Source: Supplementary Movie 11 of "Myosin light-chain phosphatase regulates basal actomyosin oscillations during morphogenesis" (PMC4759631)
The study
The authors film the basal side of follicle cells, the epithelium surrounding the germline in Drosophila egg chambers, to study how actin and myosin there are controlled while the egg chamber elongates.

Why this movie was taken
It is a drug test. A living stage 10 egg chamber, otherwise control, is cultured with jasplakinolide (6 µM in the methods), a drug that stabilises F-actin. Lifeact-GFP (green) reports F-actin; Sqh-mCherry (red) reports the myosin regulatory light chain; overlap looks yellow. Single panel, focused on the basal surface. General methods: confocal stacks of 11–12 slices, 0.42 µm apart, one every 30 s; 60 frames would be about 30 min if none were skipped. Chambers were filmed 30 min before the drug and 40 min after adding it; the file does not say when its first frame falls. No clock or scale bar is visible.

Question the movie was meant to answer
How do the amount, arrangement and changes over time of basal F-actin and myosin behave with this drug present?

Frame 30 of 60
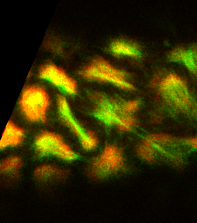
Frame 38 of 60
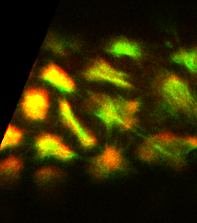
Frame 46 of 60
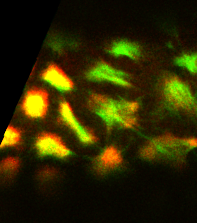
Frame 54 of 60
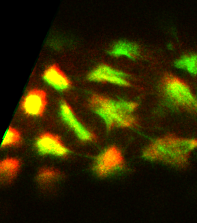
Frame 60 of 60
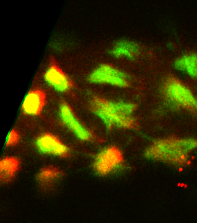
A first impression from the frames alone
Myosin leaves the bundle from one end to the other, and the end that loses it first is the one that keeps drawing in. Seen: at frames 44–46 Sqh overlaps Lifeact along most of the bundle. By frames 49–54 the lower half is Lifeact-dominated while the upper end stays Sqh-rich, and the upper end empties by about frames 56–60. Over the same frames the upper tip hardly moves, while the lower, already Sqh-poor tip retracts slightly. The earlier notes report shortening after unloading, but not this direction or the match between release and retraction. Inference: a release front, such as local phosphatase or falling Rho activity, could travel along one bundle. The retracting end might be slipping from its adhesion, being trimmed, or being reeled in by motors still bound at the far end. An offset between channels shifts both ends equally, so it does not easily explain a front that moves.

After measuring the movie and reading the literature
Myosin leaves one bundle end before the other
In one drug-treated follicle cell bundle, myosin built up at and then declined from the lower end minutes before the upper end; the lower end drew in more during the loss, but it was already moving at a similar speed beforehand, so whether losing myosin causes the movement is untested.

What cannot be tested comes first: there is no membrane, adhesion or force marker, no z stack and no second drug movie. What follows is one slender bundle, with the other six bundles of the field as a comparison.

In that bundle the described order is real. Between its moving actin tips, Sqh falls below 75% of peak at about frames 47-50 over most of the length and at 53 in the upper quarter. The end-quarter delay is 5.2 frames (1.3-6.9), and the order survives channel shifts and correction for a 20% field-wide decline. Myosin only about halves. Lifeact rises meanwhile, so simple loss of focus is unlikely. Over frames 46-60 the lower tip draws in 5 px and the upper 1.5 px.

The causal step is not supported. The lower tip was already moving at about 0.4 px per frame in frames 16-24, before it unloaded, and covered more distance before its decline than after (6.4-6.6 against 4.4-4.7 px). The late difference between ends arises because the upper tip stops. Evidence on the other side exists: the lower tip is fastest around unloading (0.44-0.48) and its speed correlates with falling Sqh (-0.46 to -0.50), whereas the upper tip moves with rising Sqh (+0.6). I therefore make no rule about loading or release. Across bundles the first-losing end draws in more in 3 of 7.

The lower end also loaded first. Two fixed pools with staggered timing fit about as well as three components, unlike the one front I simulated, so I prefer local pulses out of step, at about 55%. Five of 7 bundles lose Sqh first at their lower-right end, so a tissue-wide or optical gradient remains possible, as do a true front and two overlapping cells. In an untreated Movie 4 bundle the order of pulses is not established; DMSO bundles were not tested for direction.

The paper prints this bundle in its uneven state in Fig. 7c without comment; Fig. 7e, Fig. 5, Fig. 8 and the supplement pages read carry nothing on position along a bundle. The nearest opened work, PMC5865161, reports ROCK and myosin flows followed by local phosphatase shut-off in these cells. What is left as new is small: staggered gain and decline of myosin between the ends of one bundle on jasplakinolide. Z stacks and membrane and talin markers in more treated chambers would settle it.

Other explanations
1. Travelling release front (phosphatase or falling Rho/ROCK): about 20%. For: graded order from lower to upper; ROCK and myosin flows exist in these cells. Against: six lower bins except the tip fall within frames 47-50 and the upper two at 53; two pools suffice. No Rho, ROCK or phosphatase reporter, so untested.
2. Release causes the lower tip to retract (slipping or trimming): about 15%. For: unloading and later retraction share an end here, speed peaks at 43-51, negative correlation. Against: similar speed at frames 16-24 before unloading; more distance before than after the fall; only 3 of 7 bundles agree. Needs integrin or talin and laser cuts.
3. Motors left at the upper end reel in the lower: about 10%, overlapping with the above. For: speed drops as the upper pool falls. Against: movement preceded upper loading. Needs laser cuts.
4. Tissue-wide tilt, drug or optical gradient sets a common order: about 15%. For: 5 of 7 bundles share the direction, red/green offset drifts, about 20% common Sqh decline. Against: Lifeact rises in both halves and order survives channel shifts. Needs the z stack.
5. Two cells' bundles or overlapping strands: about 15%. For: an oblique strand plus a lower blob in frames 28-48. Needs a membrane marker.
The rivals are not exclusive, so the figures do not add to 100%.

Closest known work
Nearest opened: PMC5865161. Same: basal myosin in these cells follows a ROCK flow from the junction, and phosphatase then gathers where myosin is and shuts it off. Different, and left as new: order of decline between the two ends of one bundle on jasplakinolide, with tip positions. This is one bundle.
PMC5477492 (passages opened): local RhoA activation makes myosin flow along stress fibres and reverse when it stops; cultured cells, and release relaxes the fibre instead of shortening it.
PMC8610420 (abstract only): treadmilling follicle-cell stress fibres with unequal ends, migration stage, no drug.
PMC5399299 (keyword passages): nothing on travelling myosin or jasplakinolide, only reference hits.
PMC4759631: source. Searches in checks listed no closer report.

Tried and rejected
Rejected: my first claim that movement goes with loading better than release (lower tip contradicts it); my first claim that no direction is shared (5 of 7 share one); that an untreated Movie 4 bundle shows the same end-to-end order. There the upper peaks (21,29,38,44,57) precede lower ones (24,31,39,49,58) by 1-5 frames in 5 of 5 matched pulses, but the cross-correlation is only 0.24 at +2 and higher (0.45) at the edge of the search, -6, so order is not established. Fixed-position segments fail at the retracting tip. First drift script failed. Pairwise lags across movies were uninformative. Upper-tip positions before about frame 43 depend on threshold.

